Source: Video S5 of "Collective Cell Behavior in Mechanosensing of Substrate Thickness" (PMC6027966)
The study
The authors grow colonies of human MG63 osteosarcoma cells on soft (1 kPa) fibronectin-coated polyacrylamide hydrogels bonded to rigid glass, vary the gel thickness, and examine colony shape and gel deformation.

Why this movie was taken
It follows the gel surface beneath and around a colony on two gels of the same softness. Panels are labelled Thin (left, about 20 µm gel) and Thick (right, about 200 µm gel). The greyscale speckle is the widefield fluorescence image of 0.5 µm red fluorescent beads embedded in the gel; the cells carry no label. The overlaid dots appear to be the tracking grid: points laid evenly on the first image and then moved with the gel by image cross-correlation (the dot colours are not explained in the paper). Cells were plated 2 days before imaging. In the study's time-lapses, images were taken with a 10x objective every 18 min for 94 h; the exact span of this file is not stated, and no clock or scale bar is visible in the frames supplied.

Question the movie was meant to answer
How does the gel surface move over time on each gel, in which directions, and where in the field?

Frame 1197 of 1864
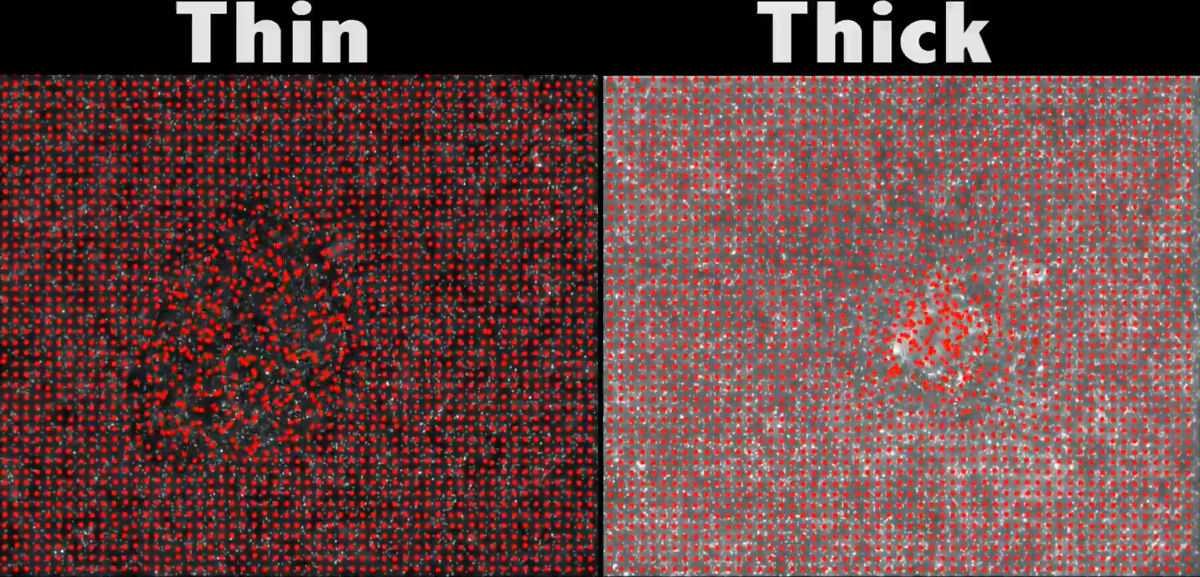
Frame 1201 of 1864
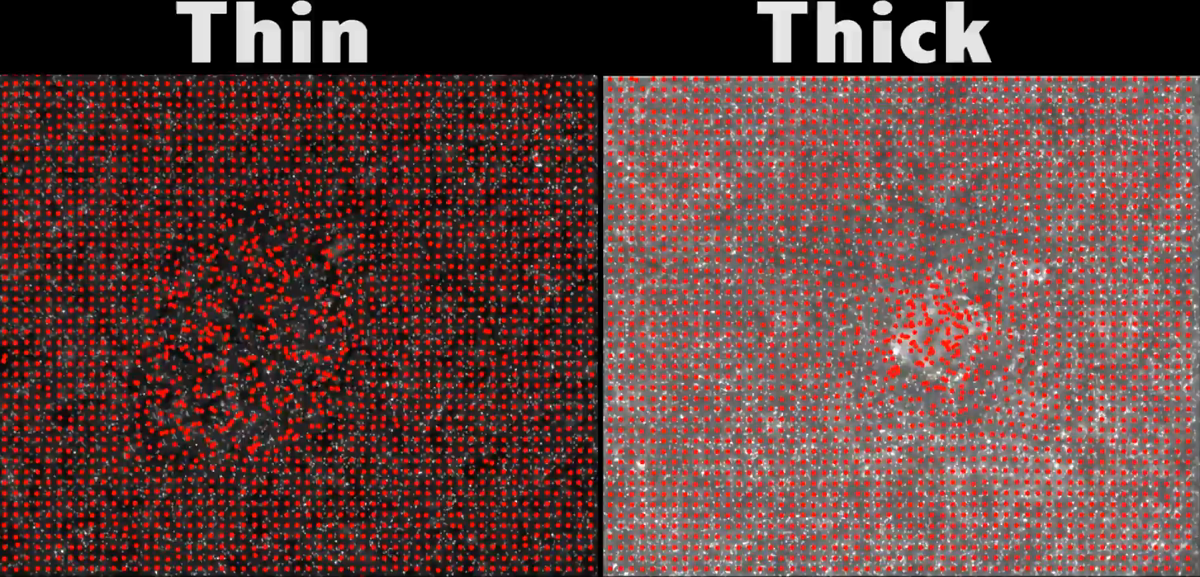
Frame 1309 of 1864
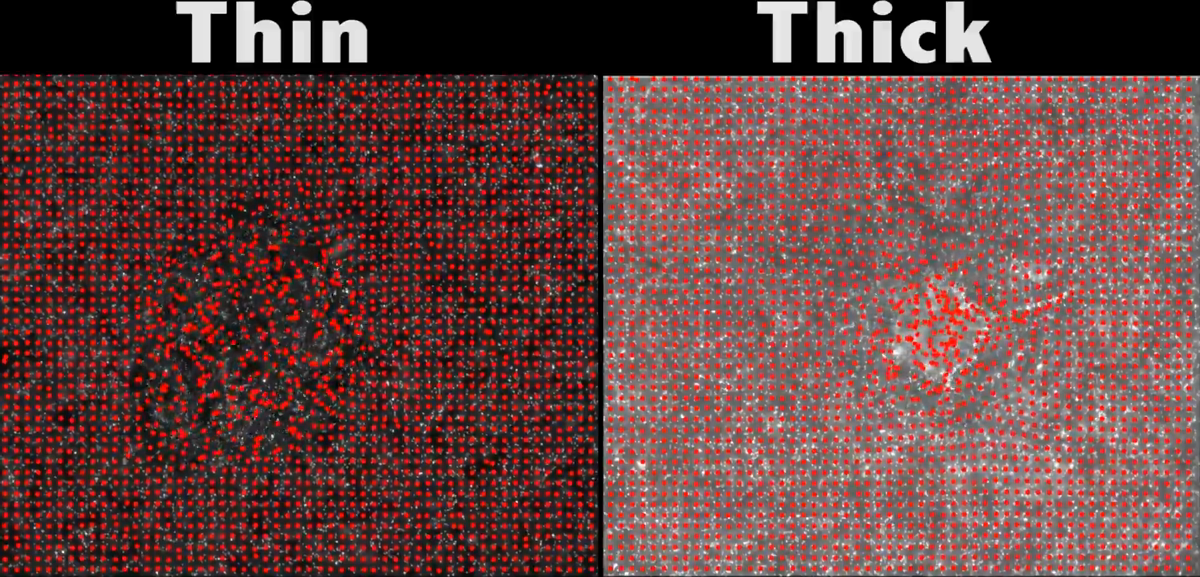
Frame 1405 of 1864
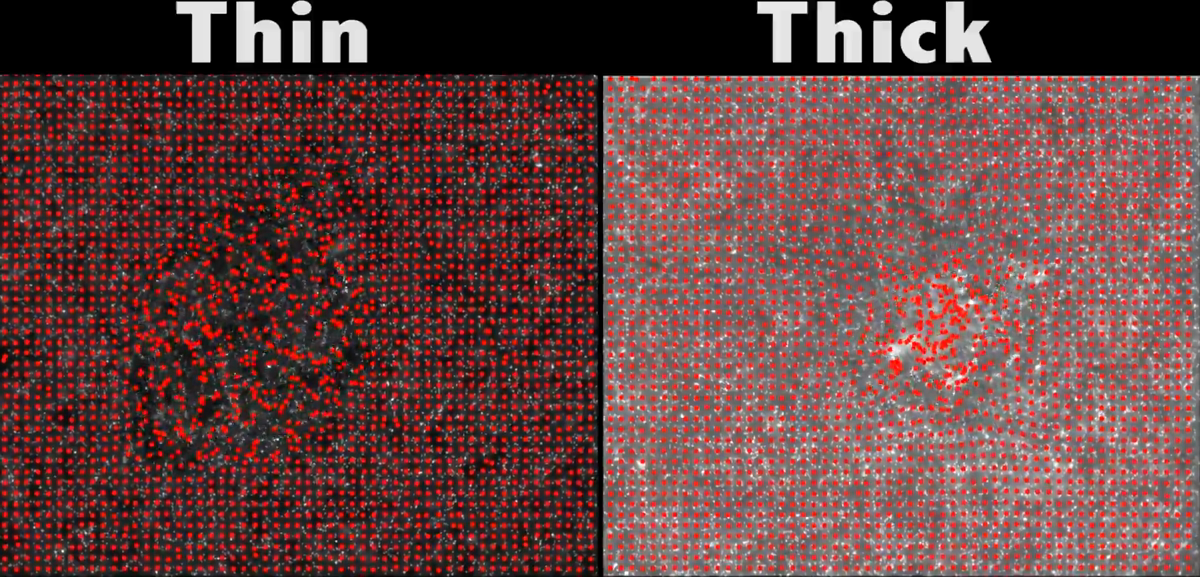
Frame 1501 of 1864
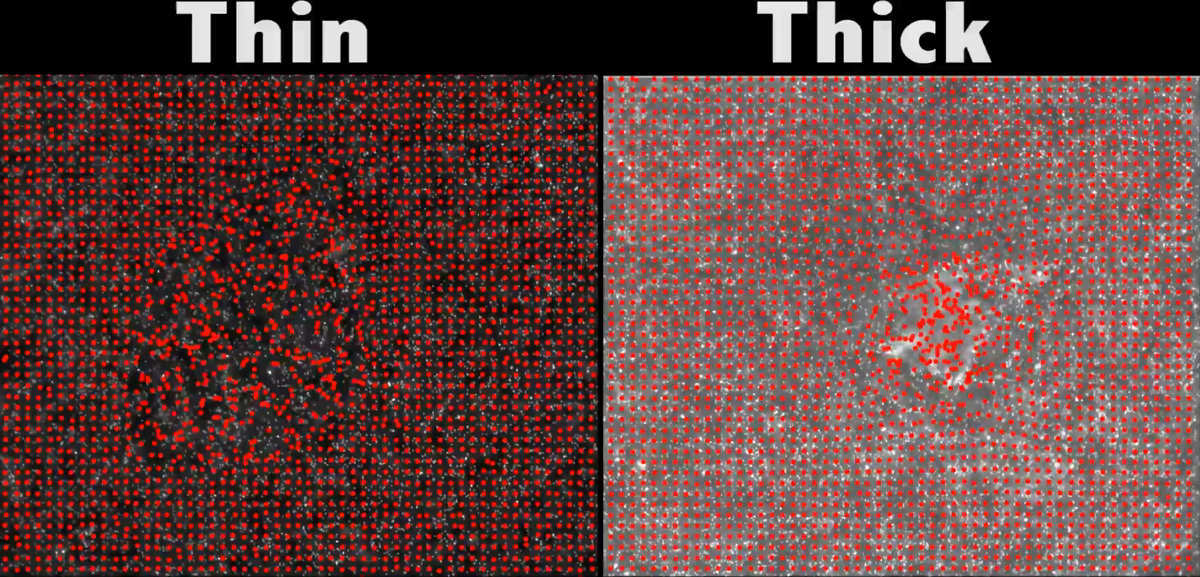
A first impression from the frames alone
A transient line of gathered beads runs roughly radially from the contracting core, as expected for a hoop-compression crease. Seen: a straight, narrow file of tightly spaced points on a bright bead line stands out at frames 1276, 1309 and 1329 and is gone by 1382, while rows around the core stay pulled inward. Per the earlier notes, the line is also in the bead images without points, and no cell extension lies along it. Established: when a surface is drawn toward a centre, material at radius r moves onto a shorter circumference, so it is compressed around the circle and can fold along radial lines. Inference: the radial orientation favours a crease driven by hoop compression over a tether or a front. Its loss without recoil suggests an unstable fold that flattened or was absorbed as loading changed, rather than a release of force. Reversible folding by a living colony would break the small-strain, flat-surface assumption of traction calculations.

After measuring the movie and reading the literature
Radial gel pinch beside colony, already reported
A straight line of gathered gel beads snaps into place beside one contracting bone-cancer cell colony and lasts about five hours; the authors already report such radial "pinches" and mark this very one with an arrow, and the gel there was not unusually squeezed beforehand, so the proposed compression crease is not supported.

The test the crease idea most needs, a height section across the line, cannot be run: there is none. The next one, high circular compression there before the line forms, came out against it.

When a colony on a thick soft gel contracts, it draws the surface inward. The first reader saw a straight file of tracking dots on one flank and read it as a radial crease made by compression around the circle.

The line is real, in one event of one colony. It builds at frame 1241, is sharp to 1329 and gone by 1381, and it is in the dot-free beads of Video S3. There its contrast jumps from 4 to 26 within 12 frames, holds for about five hours, and falls from 25 to 12 in six frames. It points at the core within about 3 degrees, and gel on both sides closes on it as it forms. Six thin-gel frames showed no such line, a weak control.

The cause is not the one proposed, as far as these data go. Just before onset, 24, 31 and 32 of 35 other sectors, in three radial bands, were more compressed than the line's own sector; strong compression came with the line. No process is seen along most of the line, but a small nub sits on the colony edge near its base. The authors' account, a pinch from an edge protrusion, fits best, though the link to the nub is inferred. A local fold started by that protrusion remains possible. A dark particle on the line came after it formed. Whether the gel recoiled is unclear: strain relaxed, but both sides moved the same way.

It is not new. The paper describes radial bead alignments as pinches, shows one in Fig. 6, reports 83% with pseudopodia and a reach of 59 um beyond them, and leaves the motion open. Video S6 has a red arrow on this very line. Figs 4 and 5 do not plot it. The nearest crease paper I opened, PMC10126204, concerns a sheared particle.

One caution: Video S6's thick beads are the Video S3 recording (r = 0.93), but the phase panels show different colonies, and background matching supports only the S3 pairing. Readers should not judge from Video S6 whether a pseudopod lies on a pinch. Whether this touched the paper's counts cannot be told.

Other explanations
1) Hoop-compression crease as proposed, arising from whole-colony contraction, about 10%. For: radial, compressive when present, switch-like, no long process seen. Against: the test it needs, high hoop strain at that azimuth beforehand, came out against it in 3 of 3 radial bands; even the on-line value of -0.11 is far below the roughly 0.35 at which a uniform soft block creases (established mechanics; smoothing and a pre-stressed or swollen surface weaken this comparison). 2) A protrusion pinches the gel and the surface then folds locally, about 20%. For: switch-like timing, line outrunning any visible process. Against: no height data. 3) Process or fibre too thin for phase contrast, about 10%; the authors cannot exclude it either. 4) A dark round particle lies on the line from about frame 641 but is absent at 617-633 when the line already exists, so it did not start it; a process reaches it by 669 as the line fades. 5) Tracking or display artefact: excluded by raw beads. A tether to the bright spot is unlikely: the line passes below it.

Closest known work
PMC6027966 (source, opened) is the nearest: same phenomenon and same event. What is left: onset timing, and the sector test showing the line did not form where hoop compression was highest. PMC10126204 (opened, passages only): a particle sheared on a soft surface makes a self-contacting crease from compressive stress; shares the mechanics, no cells in what I read. PMC5799209 and PMC10336752 (not opened, abstracts only): theory of crease nucleation and of adhesive creases. No hit described creases made by cell colonies on soft gels, but searches cover only titles and abstracts of open papers.

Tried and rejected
My first version called the crease partly supported, using strain on the line path and coarse 30-deg sectors; the finer 10-deg test went against it and I lowered it. Registration over too narrow a scale range failed, as did registration to the dotted main movie, so main and S3 events are matched by shape and order, not pixel alignment; a wider search fixed S3-S6. Colony outlines by phase texture failed at most frames and were not used. No length in micrometres is given because the scale bars and the stated 3.22-um grid disagree. One memory error and one empty run.

